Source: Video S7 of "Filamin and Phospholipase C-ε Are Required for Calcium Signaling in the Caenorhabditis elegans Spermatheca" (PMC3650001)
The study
The authors image calcium in the spermatheca of living, anaesthetised C. elegans. This contractile tube stores sperm; an oocyte enters it, is fertilised and normally passes on into the uterus through the spermatheca-uterine (sp-ut) valve. They test how filamin (FLN-1), a stretch-sensitive actin-binding scaffold, and IP3 signalling act there.

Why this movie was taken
The animal is a double mutant, fln-1(tm545) (strong loss of function or null) with itr-1(sy290gf), a gain-of-function IP3 receptor with higher IP3 affinity. It is to be compared with the fln-1 single mutant. GCaMP3 under the fln-1 promoter reports calcium (brighter when calcium rises); unlabelled oocytes are not directly marked. Single panel, wide-field epifluorescence, one focal plane, first ovulation. Colours are a lookup table: cool is low intensity, warm is high. Field 100 x 50 µm. The oocyte enters from the right (distal side), starting at 00:30. Clock is min:sec, 00:00 to 41:30; acquired at 1 frame per second, played 20 times faster than real time.

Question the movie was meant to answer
When and where does the calcium signal change in this double mutant, and what happens to the oocyte and the shape of the spermatheca?

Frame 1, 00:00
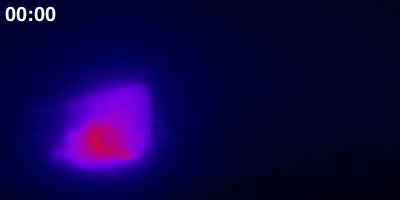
The spermatheca is a tube of myoepithelial cells, with a distal neck facing the gonad arm, a central bag that holds sperm, and the sp-ut valve leading to the uterus. At ovulation, the gonadal sheath contracts and the tube is pulled open over the oocyte. In other work, filling and stretch engage phospholipase C, whose product IP3 opens ITR-1 on the endoplasmic reticulum; the released calcium promotes actomyosin contraction, which must be timed so that the embryo is expelled through an opened valve. FLN-1 cross-links actin and could couple stretch to this pathway. Here FLN-1 is missing or nearly so, while ITR-1 responds to less IP3, so the movie asks whether a more sensitive release channel restores calcium signalling and transit when the scaffold is lost.

Thirty seconds before entry, the spermatheca is still empty and collapsed: the GCaMP3-expressing tissue forms a compact mass about 25 µm across, with no oocyte-sized cavity and no signal in the distal region the oocyte will come from. GCaMP3 is moderate, and strongest in the proximal-central part. In wide field, folded, overlapping cells and uneven reporter expression could produce that peak, so it is probably the resting baseline; one frame cannot exclude local calcium activity.

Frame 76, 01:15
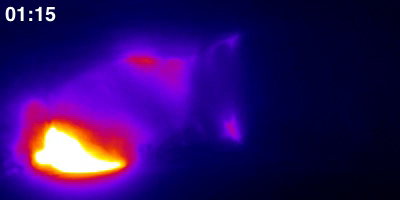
The spermatheca starts calcium signalling as the oocyte enters, first at its exit end. GCaMP3 held steady until 00:25, supporting the resting-baseline reading. By 00:40 the previously faint sp-ut valve lights up as a dumbbell-shaped structure, and by 00:50 the proximal bag flashes to saturation. The bag has barely changed shape by then, so this is probably calcium release, not tissue crowding. The signal partly falls by 01:00 and is saturated again at 01:15, suggesting at least two pulses.

Between 01:00 and 01:15 the bag opens quickly: its distal end advances about 20 µm, and two brighter spots about 25 µm apart probably mark the neck's rim, seen edge-on around the oocyte. The dim central wall may simply be thinned by stretch. The bright proximal tissue now lies against the valve, probably pushed there by the oocyte.

Release before obvious bag distension would fit a sensitised ITR-1, but entry-triggered signalling also occurs in wild type, so the single mutant must decide.

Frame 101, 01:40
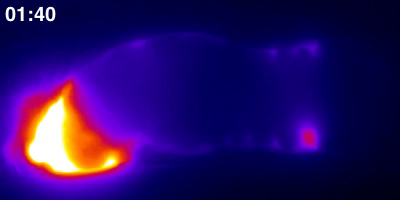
The spermatheca keeps being drawn over the oocyte while a brief calcium transient passes through its bag wall. GCaMP3 rises in this stretched wall by 01:20, stays high at 01:25, and is nearly gone by 01:35. Thinning should only dim the wall, so the rise is probably true calcium release. The signal fades from the distal side first, lingering nearer the proximal bag; reuptake and continued stretch could both contribute to the decline.

Meanwhile the neck's rim advances steadily, about 20 µm in 25 s, and its two edges stay roughly 23 µm apart, so the neck has not closed. One edge brightens modestly, through either calcium or tissue bunching. The calcium pulse therefore produces no visible constriction, perhaps because the wall is still yielding or lacks filamin's help in transmitting force.

The proximal tissue stays bright and is moulded into a cup, probably by the oocyte, but part of it drops from saturation. No oocyte exit is evident.

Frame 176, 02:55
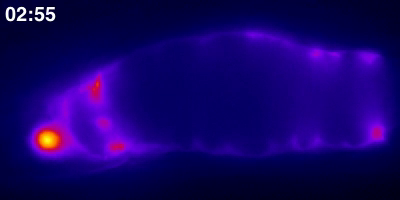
The spermatheca's large proximal calcium release ends as the tube finishes being drawn over the oocyte. GCaMP3 in the proximal bag is still saturated in part at 01:50 but has collapsed by 02:05, while this tissue keeps much the same place and outline, so the drop is probably mainly calcium clearance (SERCA pumping and reduced release) rather than thinning. The faint valve beyond it dims by 02:30. A compact focus within the valve stays bright, dims, then brightens slightly at 02:55. It is probably the core-cell syncytium, which fills the valve until the first egg displaces it (PMC8569451); its changing brightness could be calcium or focus.

The neck rim advances about 17 µm more, slowing from about 4 µm per 10 s to under 1. Its edges converge from about 23 to 19 µm, so the neck may be reaching the oocyte's tapering rear or starting to close. Neck and distal bag wall brighten modestly at the end, through calcium or relaxing stretch.

The loaded bag is thus mostly quiet: sensitised ITR-1 has not sustained strong release, and the oocyte shows no exit.

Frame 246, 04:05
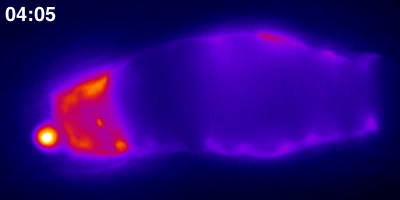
The loaded spermatheca starts a second round of calcium release. A weak pulse passes through the distal and central bag wall near 03:05 and clears by 03:15. GCaMP3 then climbs again there, slowly and diffusely from about 03:25, while the proximal tissue stays low until 03:40 before rising abruptly by 03:55 and further by 04:05, after a lull of roughly 90 s. The bag outline hardly changes, so this is probably calcium rather than crowding. The stretched wall between the two regions remains dim, so no continuous wave is seen crossing the bag. Groups of cells may be firing separately, or thin wall may hide a weak signal. Held stretch could be sustaining enough IP3 to reactivate the sensitised ITR-1 without filamin.

Force is modest so far: the neck edges draw in by perhaps 2 µm, hinting at closure, but the bag is not visibly squeezed and no oocyte exit is evident. The probable core-cell plug rounds up and brightens beside the bag's exit end, which could reflect local calcium, compaction or focus.

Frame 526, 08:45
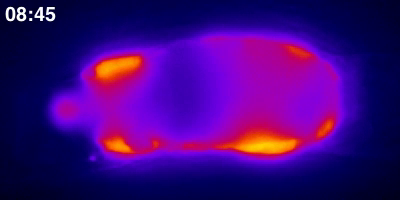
The spermatheca now pulses rhythmically while it closes its distal neck and opens at its exit end. From 04:50 GCaMP3 flashes in the distal and central wall about every 20 s, some twelve times by 08:45, on a rising baseline. The distal wall tends to lead the central wall, and the proximal tissue follows by about 5 s, so these are probably calcium waves travelling toward the exit. Cycling of sensitised ITR-1 between release and recovery would suit this rhythm, which thus arises with little or no filamin.

The neck rim folds inward by 05:40, tapers by 07:10 and is rounded off by 08:00, and the organ shortens from about 82 to 64 µm while staying about 29 µm wide. Constriction is therefore strong at the neck.

At the other end the proximal tissue first forms a continuous cup with the core-cell plug set in it. From about 06:20 to 08:45 the cup's base dims and its two sides draw apart, from about 13 to 20 µm between their brightest parts, leaving the plug outside the gap. The valve is probably dilating and the oocyte starting to push the plug ahead of it, although the oocyte itself is unseen.

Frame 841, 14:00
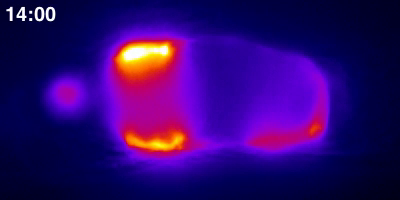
The spermatheca sustains bag-wide calcium pulses while its exit end draws back, then splits into an active proximal part and a quiet remainder. GCaMP3 peaks about every 15 s, seventeen times between 08:55 and 13:40, with the whole bag rising almost together. The interval lengthens to 20–30 s over the last few peaks. By 14:00 the central and distal wall has collapsed while proximal tissue stays partly saturated behind a sharp border. The outline is unchanged, so this is probably calcium clearance in one group of cells but not its neighbours.

The bag shortens from about 64 to 54 µm by 12:15, mostly because its proximal end retracts, and keeps its width. Both sides of that end remain about 20 µm apart, and the probable core-cell plug lies free, about 15 µm beyond, by 11:20. Since the neck is closed, the loaded volume has probably gone forward: the bag is sliding back over an oocyte that now protrudes through a dilated valve. The retraction stalls by 12:15 although strong pulses go on, so force transmission or uterine resistance may limit it. The plug's changes in brightness come with blurring, so they are probably focal.

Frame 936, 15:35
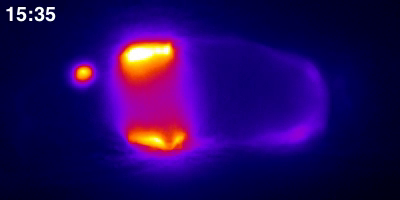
The spermatheca's proximal cells drive a release that spreads backward, toward the distal end, and stops short of it. The distal wall finishes quieting by 14:15. GCaMP3 then rises beside the saturated proximal tissue, and its front advances by 14:45 about 17 µm along one side and 11 µm along the other. The recruited central wall stays bright for roughly 30 s, longer than the earlier pulses, while the distal wall brightens only faintly. The signal collapses on the further-reaching side by 15:15 and on the other by 15:25, returning to nearly the earlier border.

The direction is the reverse of the distal-led pulses, so the proximal cells can act as a source. Calcium or IP3 may spread through cell junctions into neighbours that then fire and recover, but asynchronous firing is also possible. The sharp border's return supports a proximal group with its own sustained release.

The bag's outline barely changes, so this release brings no visible squeeze and no further emergence. The probable core-cell plug moves about 6 µm while sharpening, as a mobile body in the uterus would.

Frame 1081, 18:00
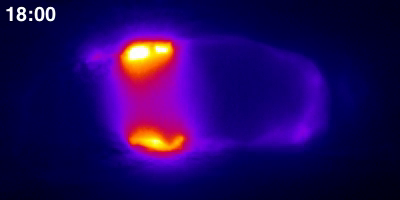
The spermatheca settles into a plateau: its proximal cells hold high calcium while the central and distal wall stays quiet. GCaMP3 remains partly saturated on both sides of the proximal bag, behind the same border, now for about four minutes since 14:00. The rhythmic pulses have stopped, and no further recruitment of central cells occurs. Such persistence suggests release and clearance are balanced in these cells, probably helped by the sensitised ITR-1. Yet the bag neither shortens nor narrows, so this regional activity is at most holding tension, perhaps gripping a partly emerged oocyte, and no further exit is evident.

The probable core-cell plug moves about 4 µm toward the bag by 16:50, growing a short tail on its uterine side, then abruptly loses most of its signal by 17:10, leaving faint, patchy remnants. Defocus alone should have spread its light into a broader halo, so calcium clearance, leakage or break-up of this displaced body becomes more plausible.

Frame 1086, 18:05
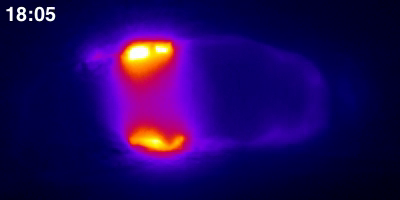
The spermatheca's distal end loses a weak, local calcium signal while its proximal cells hold their plateau. GCaMP3 at 18:00 is slightly raised around the distal cap, most clearly in two small patches beside the closed neck. By 18:05 both patches have faded close to the level of the neighbouring wall. The cap keeps its position and curve, and the proximal signal is unchanged, so stretch, a general focus shift or bleaching is unlikely. A few distal cells are probably clearing a small release back into the endoplasmic reticulum, though the change is faint enough that video compression could exaggerate it.

If real, it qualifies the earlier note: the distal wall was not wholly quiet, and its cells can still release some calcium independently of the proximal group, with nothing seen crossing the dim central wall. So weak a signal produces no visible squeeze, and the bag keeps its length around whatever part of the oocyte it still holds.

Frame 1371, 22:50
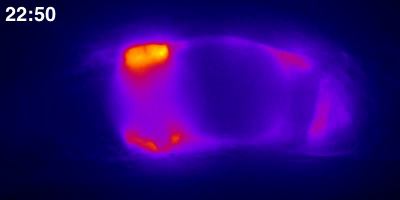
The spermatheca's distal end loses its closed shape, then its neck region switches on, while the proximal plateau winds down. The change is quick: the smooth cap still present at 18:05 has broken up by 18:10 into two wall edges, about 19 µm apart, with a faint tilted band beyond them. It comes within seconds of the cap's calcium falling. The closed end may be relaxing as tone is lost, or the rim cells may have dimmed enough to reveal folds behind them.

That layout holds until about 22:25. From 22:40 to 22:50 GCaMP3 rises sharply in one edge, the band and tissue extending about 8 µm beyond the old cap, probably a new distal calcium release. Renewed stretch could trigger it, either by contents bulging back through a loosened neck or by another oocyte arriving; neither is directly visible, and tissue moving into focus could add signal.

Proximal GCaMP3 declines gradually from about 20:30 and unevenly, with one side dropping most by 22:50, probably as clearance overtakes release. The sensitised ITR-1 thus prolongs release without making it permanent. The proximal end stays open and in place, so no further exit is evident.

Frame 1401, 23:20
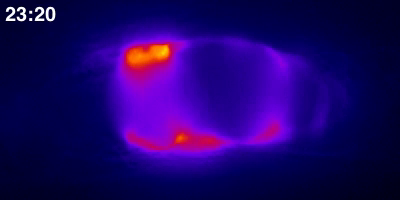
The spermatheca fires a calcium wave from its distal neck through the bag, strengthening the case that the brightening at 22:50 was a true release. GCaMP3 rises first in the outer neck band and along one side (22:55–23:00), then flares across the bag by 23:05. It peaks distally near 23:10 and in the opposite proximal-central wall at 23:15, so the wave runs toward the exit. By 23:20 most of it has collapsed while the plateau cells on one side stay bright, so clearance is fast and a lighting change is excluded. Cell-to-cell spread of calcium or IP3 is likely, with sensitised ITR-1 lowering the firing threshold.

The waning proximal cells on the other side do not refire beside a saturated neighbour, perhaps because their stores or receptors are exhausted.

During the wave a bright bar joins the distal edges, leaving a dim pocket between it and the neck band; this could be a ring or fold tightening around bulging contents, or a border between active and less active cells. The bag barely shortens, so this single strong wave drives no further exit.

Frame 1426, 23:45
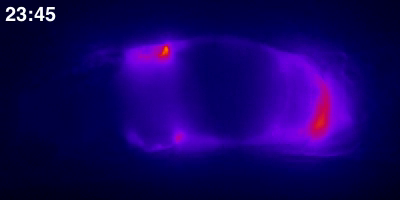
The spermatheca clears its bag-wide calcium wave and then starts a new release at the distal neck. GCaMP3 falls to a dim level across the distal and central wall by 23:25. The last plateau cells, on one side of the proximal bag, fade to a small hot spot by 23:40, so this long-lasting release is ending, probably as stores run down or ITR-1 inactivates.

The neck band glows faintly at 23:40, then fires as a crescent about 14 µm long by 23:45, with the wall behind it also lit. Proximal tissue does not brighten, so the release is still local. It follows the previous neck firing by roughly 50 s, suggesting the neck now acts as a repeat initiation site, perhaps restretched by its contents.

The lit wall forms a smooth dome about 9 µm beyond the earlier bar, which suggests the bar marked a border between active and silent cells rather than a tightening ring. The dome could enclose bulging contents or a second arrival. The bag shows no clear squeeze or further exit.

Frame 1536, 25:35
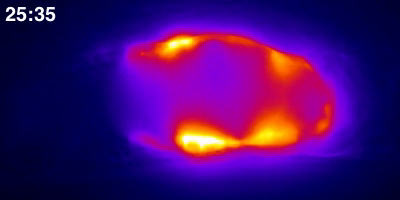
The spermatheca restarts a regular train of calcium waves, with peaks at 23:55, 24:20, 24:45, 25:10 and 25:35, about 25 s apart. Each of the first waves repeats the same order: the neck dome lights, the distal wall follows within about 5 s, and the central and then proximal wall within about 10 s more. The neck lit at 23:45 leads the 23:55 peak, and the neck lit at 24:05 leads the distal wall at 24:10 and the bag-wide flare at 24:20. The distal end is therefore the probable pacemaker, and calcium or IP3 passing between cells would carry the signal toward the exit.

The proximal-central wall clears almost fully between waves, while the distal wall clears less each time, so its baseline climbs and its lead becomes harder to see by 25:35. Fast cycling of ITR-1 and store refilling could set this rhythm without filamin. Former plateau cells on one side partly rejoin each peak and grow brighter, suggesting recovery.

The bag scarcely changes length or width. Coordinated exit-directed waves are thus present but, at least here, do not move the oocyte further.

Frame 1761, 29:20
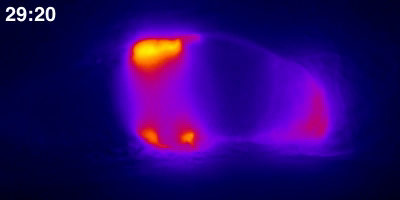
The spermatheca keeps pulsing every 20 s, then the train ends and calcium stays high only proximally. GCaMP3 in the central and proximal wall peaks eight more times from 25:55 to 28:20. It falls each time, but less deeply as the baseline rises, while the distal wall stays high throughout with only shallow dips. The last pulse is different: it comes after a longer gap, stays up from about 28:45 to 29:05, then collapses across the central and distal wall by 29:20, leaving a residue at the tip. The first train also ended in slowing pulses, so stores or ITR-1 may tire gradually before failing together.

Meanwhile the former plateau cells on one side of the proximal bag brighten steadily from about 26:50, supporting recovery of their stores or receptors. The opposite side narrows to two small foci by 29:20.

Sensitised ITR-1 thus supports both rhythmic and prolonged release without filamin. The bag stays about 50 µm long with its proximal end open, so these pulses neither empty it nor visibly push the oocyte further.

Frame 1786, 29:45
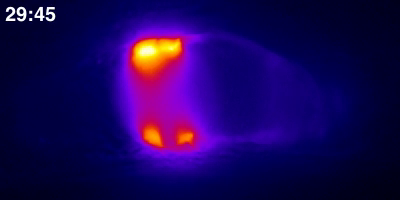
The spermatheca's distal cells finish clearing their prolonged calcium release, leaving only the proximal cells active. GCaMP3 in the distal wall fades first on the side facing the central bag, so the signal narrows to the tip by 29:30. The tip then falls fastest, leaving a thin band by 29:35 and almost nothing by 29:45. This is probably calcium pumped back into stores as ITR-1 release stops, although relaxation and thinning could add to the dimming.

The smooth closed rim is still faintly seen at 29:40 but is broken by 29:45, with the neck band showing beyond it. The same sequence followed the loss of distal calcium at 18:05, which suggests that neck closure depends on continuing calcium; dimmer rim cells merely revealing folds would look similar.

Proximal cells brighten slightly over the same seconds, which excludes bleaching or a lighting change. The former plateau side nears saturation, and the two foci opposite enlarge a little, so their decline has halted. The proximal group can therefore sustain release without distal activity. The bag's width and proximal end do not change, so no further exit is evident.

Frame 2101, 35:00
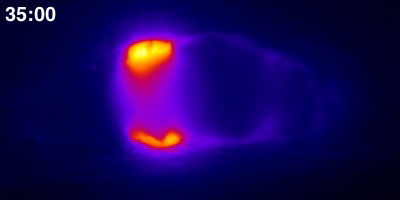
The spermatheca enters a second proximal plateau: GCaMP3 stays near saturation on the former plateau side, now roughly eight minutes after its recovery began, while the central and distal wall stays quiet. Opposite, the two foci gradually join into a continuous band by 34:10–35:00, through spread of release or the folded tissue unfolding. No bag-wide pulse occurs at all, so the rhythm has stopped as it did after the first train.

The proximal tissue shifts about 2 µm toward the valve while the distal folds stay put, so the quiet wall between them probably yields and lengthens. Sustained proximal calcium thus brings no net shortening and no further exit.

The distal end keeps the loosened, stepped form it took at 29:45, and its folds sharpen, with a fainter lobe and neck band beyond. This resembles the layout before 22:25. Its persistence with distal calcium low fits a neck that has lost tone; contents bulging back, or another oocyte arriving, could fill the lobe, but neither is directly visible.

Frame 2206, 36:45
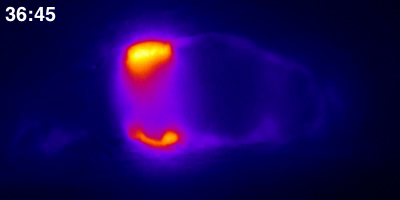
The spermatheca holds its second proximal plateau, while tissue on the uterine side switches on abruptly. No comparable signal is there at 36:30 or 36:40, but by 36:45 a faint, irregular GCaMP3 patch about 17 µm long tapers toward the bag, with a dim curved edge beyond it. Its place fits the sp-ut valve or adjoining uterine cells, so this is probably a weak calcium release there, although valve or uterine tissue moving into focus is also possible. The bag does not move and its proximal signal does not surge, so this release is neither caused nor followed by a visible push on the oocyte.

The former plateau side stays near saturation; the opposite band thins slightly, perhaps as clearance begins to exceed release. In the quiet distal wall, the fold on one side softens and the step becomes a smoother taper. This modestly supports distal relaxation, with the lobe joining the main cavity, though what fills it remains unseen.

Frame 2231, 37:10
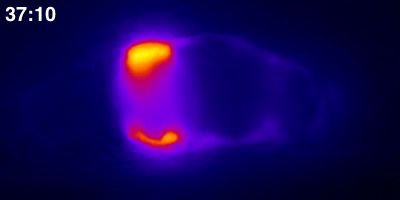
Uterine-side cells fire a brief calcium transient, while the spermatheca holds its proximal plateau. By 36:50 the patch seen at 36:45 has become part of a chamber outline about 25 µm long. GCaMP3 holds there through 37:00, dips at 37:05 and is almost gone by 37:10. The first-lit side also dims first, so activity probably spread from it and ended in the same order. The chamber's walls stay in place and the bag stays sharp and equally bright, so movement into focus, suggested at 36:45, now looks unlikely.

The outline continues the bag's own walls from its open proximal end and tapers away from it, so bag and chamber together span nearly 80 µm, close to the 82 µm of the loaded organ. It is therefore probably the stretched valve or adjoining uterine tissue wrapped around the emerged front of the oocyte. Near-simultaneous lighting would suit a syncytium; the valve is one, and its core cells partly surround the newest egg after a first ovulation (PMC8569451). The trigger is unknown.

The bag does not answer this transient or move, so it fires separately and the oocyte advances no further.

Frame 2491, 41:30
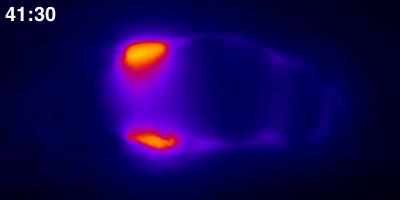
The spermatheca ends the movie with its contents apparently stuck partway out and its proximal cells holding the second plateau, now almost 15 minutes after recovery began at 26:50. GCaMP3 on the former plateau side contracts slightly and the wall between the two bright sides dims by 41:30, perhaps as clearance begins to overtake release. The opposite band stays bright and evens out along its length, so clearance there, suggested at 36:45, looks unlikely. The proximal tissue slips only about 1 µm toward the valve, and the central and distal wall stays quiet. The neck band becomes slightly clearer, without a new release. No bag-wide pulse or repeat of the uterine transient occurs.

About 41 minutes after entry the bag is still distended and about 50 µm long, open at its exit end, and has not collapsed as an emptied spermatheca would. Without filamin, sensitised ITR-1 thus accompanies strong, rhythmic calcium release and probable partial emergence, but not complete transit. Force transmission or the ability to restart pulsing is probably still missing; how much the mutation restored requires the fln-1 single mutant.

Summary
The spermatheca is a contractile tube that should load an oocyte, close its neck and expel the embryo through the sp-ut valve. IP3-gated calcium release drives actomyosin contraction, and filamin could link stretch to that pathway.

Here, calcium rises at the valve and proximal bag by 00:50 as the oocyte enters, and mostly clears by 02:05. Release resumes from about 03:25. From 04:50 to 13:40 the bag pulses about 29 times, first every 20 s with the distal wall leading, then every 15 s almost together. During this train the neck closes (05:40–08:00), the proximal end opens and lets go of a body that is probably the valve's core-cell plug, and the bag shortens from about 82 to 54 µm by 12:15. The oocyte has therefore probably moved partway out. From 14:00 the proximal cells hold a plateau, and one release spreads backward from them (14:15–15:25). A wave from the neck (22:55–23:15) and a second train every 20–25 s (23:55–28:55) follow without further movement. A second proximal plateau lasts to 41:30, with the bag still distended.

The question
The movie answers when and where calcium changes: entry-triggered proximal release, two trains of pulses, mostly led from the distal end when an order can be resolved, and proximal plateaus (14:00–23:40, 26:50–41:30). The shape is also clear: loaded and stretched, closed distally, opened proximally, shortened by 12:15, then stalled near 50 µm.

The oocyte is unmarked, so partial exit is inferred from the open proximal end, the displaced plug, the loss of bag length while the neck was closed, and the outline beyond the bag at 36:50. The fln-1; lfe-2 movie, described by its authors as a partial exit, has the same shape. In the one fln-1 single-mutant movie, strong bag-wide pulses begin only near 13:50, mostly 28–60 s apart, and the authors report no exit. Sensitised ITR-1 therefore probably brings rhythmic release forward, speeds it and aids emergence, but does not restore transit. One animal per genotype cannot prove this, and brightness cannot be compared safely between movies.

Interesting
1. Pulses run toward the exit but stop abruptly, leaving proximal cells that hold calcium for minutes behind a sharp border (14:00, 29:20). Those cells can even drive release backward (14:15–14:45). I am confident of the rhythm and plateau; the cause is a guess. Proximal cells may have more ITR-1 or weaker clearance. Gap-junction or SERCA knockdown with confocal imaging would test it.

2. The distal end loses its closed rim within seconds of losing calcium (18:05–18:10, 29:40–29:45). Neck closure may need continuing calcium, although dimmer cells could simply hide the rim. I am fairly sure of the timing, less sure that the neck opens. A membrane marker and optogenetic distal activation would test this.

3. A chamber continuous with the open proximal end lights for about 20 s (36:45–37:05) without any response from the bag. It is probably valve or uterine tissue around the emerged oocyte. I am fairly sure the signal is real, but less sure which cells make it. Valve-core and uterine markers, with a membrane-marked oocyte, would show this.

